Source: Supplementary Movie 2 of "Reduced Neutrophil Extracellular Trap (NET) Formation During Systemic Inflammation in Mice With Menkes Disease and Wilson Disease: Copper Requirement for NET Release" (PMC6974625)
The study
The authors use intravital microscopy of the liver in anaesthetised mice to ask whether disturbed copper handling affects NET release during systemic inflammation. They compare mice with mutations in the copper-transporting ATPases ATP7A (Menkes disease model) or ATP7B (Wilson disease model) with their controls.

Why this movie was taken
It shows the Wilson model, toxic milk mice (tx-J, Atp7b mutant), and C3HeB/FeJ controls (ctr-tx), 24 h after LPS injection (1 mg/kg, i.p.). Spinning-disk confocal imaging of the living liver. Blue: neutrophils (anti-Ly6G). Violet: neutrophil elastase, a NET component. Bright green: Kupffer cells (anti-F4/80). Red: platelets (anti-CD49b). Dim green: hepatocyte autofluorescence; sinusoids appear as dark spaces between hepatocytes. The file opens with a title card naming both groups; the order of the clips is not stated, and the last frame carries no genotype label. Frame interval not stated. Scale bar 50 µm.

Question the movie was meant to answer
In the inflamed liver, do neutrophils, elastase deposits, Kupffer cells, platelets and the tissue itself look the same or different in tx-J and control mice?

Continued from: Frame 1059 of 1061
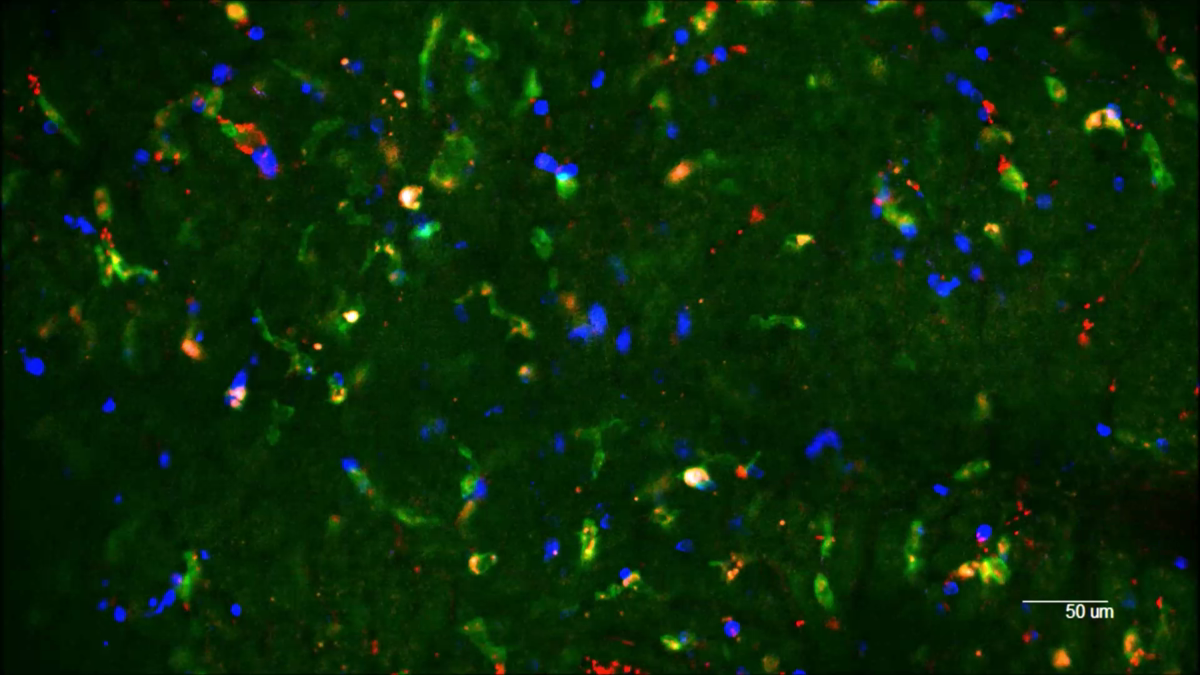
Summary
In the inflamed liver, neutrophils lodge in sinusoids where Kupffer cells sit and platelets adhere. NETs released there could trap microbes but also injure tissue. After titles and key, the movie shows a labelled ctr-tx clip (frames 481 to 653) and then, after a tx-J title, the Wilson clip (from about frame 775). Real time is unknown.

The control liver has clear hepatocyte plates, many slender Kupffer cells, few neutrophils, and fine elastase threads fixed along sinusoids. The tx-J liver opens at frame 775 with many neutrophils, single or clumped, about a third touching Kupffer cells. By 899 many lone neutrophils had moved or faded while clumps stayed, and one platelet group compacted. Through 1023 and 1059 neutrophils kept arriving and leaving around a held subset. A shift in depth explains much of the late dimming, including several CD49b masses. Elastase stayed mainly on neutrophils, with a few small extracellular traces and no visible release.

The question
The two fields look different. Neutrophils cover about 1300 to 1700 µm² in ctr-tx and 7900 falling to 4100 µm² in tx-J, so roughly three to five times more in tx-J. Fixed extracellular elastase is the reverse: about two to five times less area in tx-J, depending on threshold, or over tenfold less per neutrophil area at a middle threshold. The fraction of neutrophil area that is elastase-positive is similar (about 13 to 19% against 11 to 15%). Total CD49b area at the start is similar. F4/80-positive objects are somewhat fewer in tx-J (about 134 against 160 to 200). Sinusoids stand out less, which suggests altered tissue, such as the fibrosis known in tx-J livers (PMC7925478).

This supports more neutrophil accumulation but fewer NET-like deposits in tx-J. It is one displayed field per group, without stated age or matched display settings, and elastase without DNA cannot prove NETs. Fewer deposits could mean less release, faster clearance or poorer anchoring; in other work von Willebrand factor anchors NETs to liver sinusoids (PMC4389265). The movie cannot show that copper itself is the cause.

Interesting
First, compact Kupffer cells bright in F4/80 and CD49b occur in both livers, but about 21 in tx-J against 4 in ctr-tx also carry Ly6G- or elastase-channel signal. They may have taken up neutrophil debris, though pigment autofluorescence, overlapping neutrophils or nonspecific antibody uptake would look similar. Confidence is moderate for the difference and low for the cause; unstained and isotype controls plus high-resolution imaging would test it.

Second, between frames 899 and 1019 in tx-J, neutrophils touching Kupffer cells stayed at every sampled time more often than the others (62% of 29 against 30% of 64). The control clip showed no such advantage, but with only 22 and 24 cells. Kupffer cells might create adhesive niches, or both cells might collect where flow is slow. Confidence is moderate for the persistence and low for the cause; dwell times and flow after Kupffer cell depletion or CD44 blockade would separate these.

Third, a large CD49b-outlined cell near the dark vessel in tx-J stretches after frame 775 but stays in place until the plane shifts. Similar round cells appear in ctr-tx. CD49b may thus report retained NK cells as well as platelets. Confidence is low to moderate; co-staining for CD41 and NK1.1 (if the strain expresses it) or NKp46 would distinguish them.

